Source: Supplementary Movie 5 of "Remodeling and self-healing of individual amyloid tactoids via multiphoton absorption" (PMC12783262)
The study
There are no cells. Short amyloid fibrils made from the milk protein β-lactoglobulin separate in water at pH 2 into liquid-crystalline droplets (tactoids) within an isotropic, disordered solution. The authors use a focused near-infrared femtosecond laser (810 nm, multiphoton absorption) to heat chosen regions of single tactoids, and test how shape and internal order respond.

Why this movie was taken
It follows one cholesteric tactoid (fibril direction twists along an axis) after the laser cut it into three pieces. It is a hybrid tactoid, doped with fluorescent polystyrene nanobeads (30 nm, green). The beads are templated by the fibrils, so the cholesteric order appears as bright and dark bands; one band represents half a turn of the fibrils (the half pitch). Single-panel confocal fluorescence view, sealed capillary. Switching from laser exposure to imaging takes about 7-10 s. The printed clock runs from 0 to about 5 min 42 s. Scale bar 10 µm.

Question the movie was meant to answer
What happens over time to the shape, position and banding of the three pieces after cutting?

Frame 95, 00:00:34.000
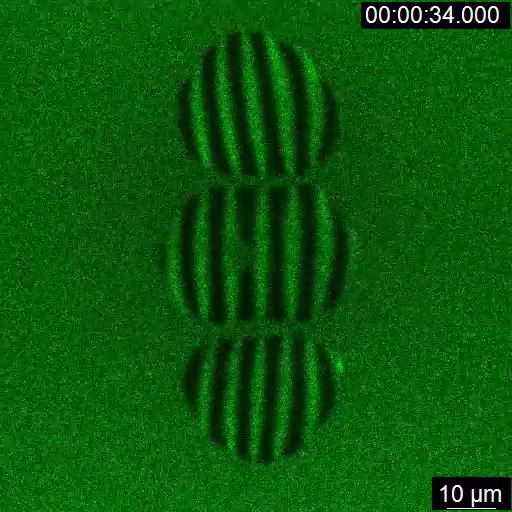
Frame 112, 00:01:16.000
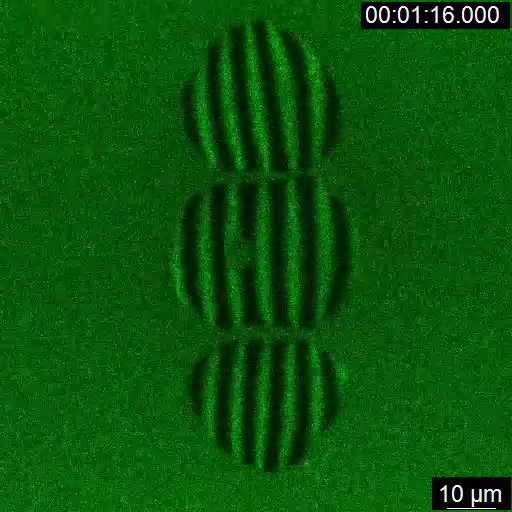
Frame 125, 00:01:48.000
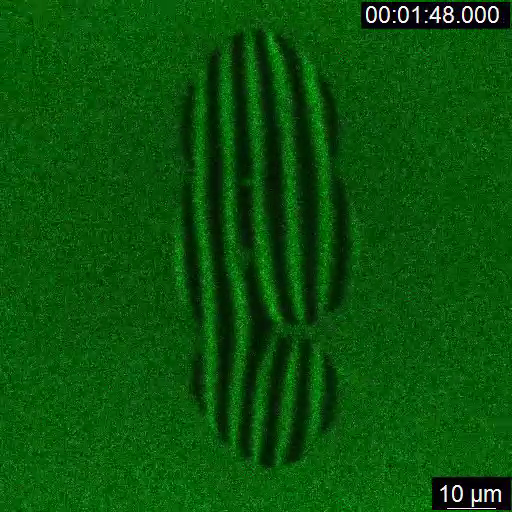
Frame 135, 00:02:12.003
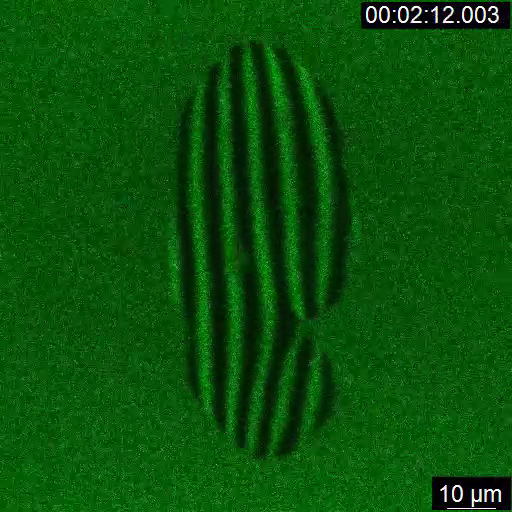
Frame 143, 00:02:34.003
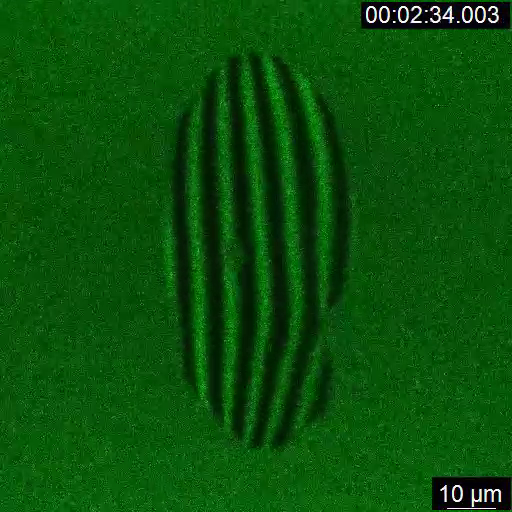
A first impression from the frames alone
Coalescence starts abruptly across an apparently micrometre-thick film, after a plateau. The upper gap narrows from about 3.4 to 2.7 µm by 0:34, holds near 2.6 µm until 1:16, and is bridged on one side by 1:22. Most of it closes by about 1:34. In ordinary droplets a film normally drains to well below a micrometre before it ruptures (established knowledge), so a jump over about 2.5 µm is unexpected. My inference is that ordered fibrils nucleate or align across the gap, perhaps because the gap holds fibrils released by the cut, or that two parallel-aligned faces attract through anchoring and elasticity. The simpler alternative is that the faces were much closer above or below this optical plane and the join entered the plane sideways.

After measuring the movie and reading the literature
Cut droplet rejoins at its edges, band by band
When a laser-cut liquid-crystal droplet heals, the pieces first touch at an edge of the cut; the first contact singled out here formed where the gap had already thinned to about one micrometre, while some other stripes joined from wider gaps, for a reason that images of a single plane cannot settle.

The test this question most needs, a z-stack or polarised view of the gap during joining, does not exist in these files, so the mechanism stays untested.

After the laser cuts a striped amyloid droplet in three, thin isotropic gaps separate the pieces until they rejoin. The first reader saw the upper gap hold near 2.6 µm and jump shut between 1:16 and 1:22, and asked whether fibrils order across it. The gap is visible only across dark bands, so I followed each band separately; unique frames are 2-4 s apart.

At the named site, the right flank of the upper gap, the plateau is not there. The gap thins from about 1.9 to 1.1 µm in 72 s, then closes within 10 s, about ten times faster. A blur-corrected fit allows up to 2 µm, so even this is uncertain.

Some other sites do close abruptly. The left of the upper gap stays at 2.35 µm until 1:16 and is largely gone by 1:30. The first band to join in the lower gap goes from about 2 µm to 0.45 µm within 12 s. Movie 8 has a gap of about 2 µm that vanishes within about 6 s. Movie 6, noisier, joins from about 0.6-1 µm. So 2 of 4 first bridges start from 2 µm or more.

I then asked whether bands narrow or fade at fixed width. Of 8 bands in Movie 5, 1 fades in every closing frame, 2 mostly fade, 3 narrow and 2 are mixed. There is no single mode.

What repeats is place: in 4 of 4 gaps the first join is at an end of the cut. In the lower gap, 4 of 4 bands then join in order while those ahead widen; in two gaps both ends join and leave a central pocket. I infer a neck spreading in and out of the plane, about 55% likely. Against it, the upper gap is not sequential and its two narrowest bands close first.

A rival stays open: comparable fibrils have a coherence length of 1.0-1.3 µm (PMC9120485), so two soft edges might overlap at 2-2.6 µm. Fluorescence cannot show this.

The source paper reports and plots delayed zipping, and a reviewer noted the one-ended start. Figures 4 and Supplementary 18, 19, 21, 22 and 23 give no gap width over time. Fusion of cholesteric tactoids is known (PMC4857480). What is left is a small measured detail, mostly ordinary.

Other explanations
A. Overlap of diffuse interfaces, or ordering across the gap: about 20%, may coexist. For: the same group's table for comparable β-lactoglobulin fibrils lists coherence length 1.0-1.3 µm and tension about 1 µN/m (PMC9120485); two such lengths are about 2-2.6 µm (inference; values are not for this sample). Against: no order signal; fading in only 1 to 3 of 8 bands; Movie 5 upper and Movie 6 join from about 1 µm or less.
B. Ordinary thinning, then rapid joining near the resolution limit: about 15% as the whole account. Fits x≈307 (the named site), x≈249 and Movie 6; fails x≈220, L224, Movie 8.
C. Thermal rupture of the film: roughness sqrt(kT/γ) about 0.06 µm at 1 µN/m (my calculation), too small for 2 µm; about 5%.
D. Attraction between aligned faces: about 5%. Predicts accelerated narrowing; seen at x≈307, not L224; rival B predicts it too.
E. Artefact: duplicates exist but the decline spans unique frames; edges are 1.1-1.7 µm wide (10-90%), so sub-micrometre gaps are not trustworthy.

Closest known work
Nearest: PMC12783262 (source; opened in part) has the same movies and reports delayed onset and zipping. Left as new: only per-band gap widths, the edge-first count and the pocket. PMC4857480 (opened, fusion passages): cellulose nanocrystal cholesteric tactoids fuse, with bands bending or dislocating; same kind of event, no gap thickness in the passages read. PMC9120485 (opened, passages): relaxation of β-lactoglobulin tactoids; tension and coherence length; puts coalescence out of scope. PMC9899263 (opened by keyword): no coalescence passage returned. PMC7591495, PMC13367829: search hits only. Film-rupture searches found nothing on point; colloid-polymer coalescence work is recalled, not checked.

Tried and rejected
Whole-cut average gap width mixes bands and breaks down after the first bridge. First crop missed the upper gap, redone in a check. Splicing rejected. Claim that bands fade at constant width: tested on 8 bands and cut down to 1 clear and 2 mostly. Claim that thickness never sets the order: dropped, since the two narrowest upper bands close first. Movie 8 early frames unused, as the sampling line did not follow the gap; its second band gave noisy widths. Movie 6: most lines unusable because bands are offset and thin; ends partly unreadable.

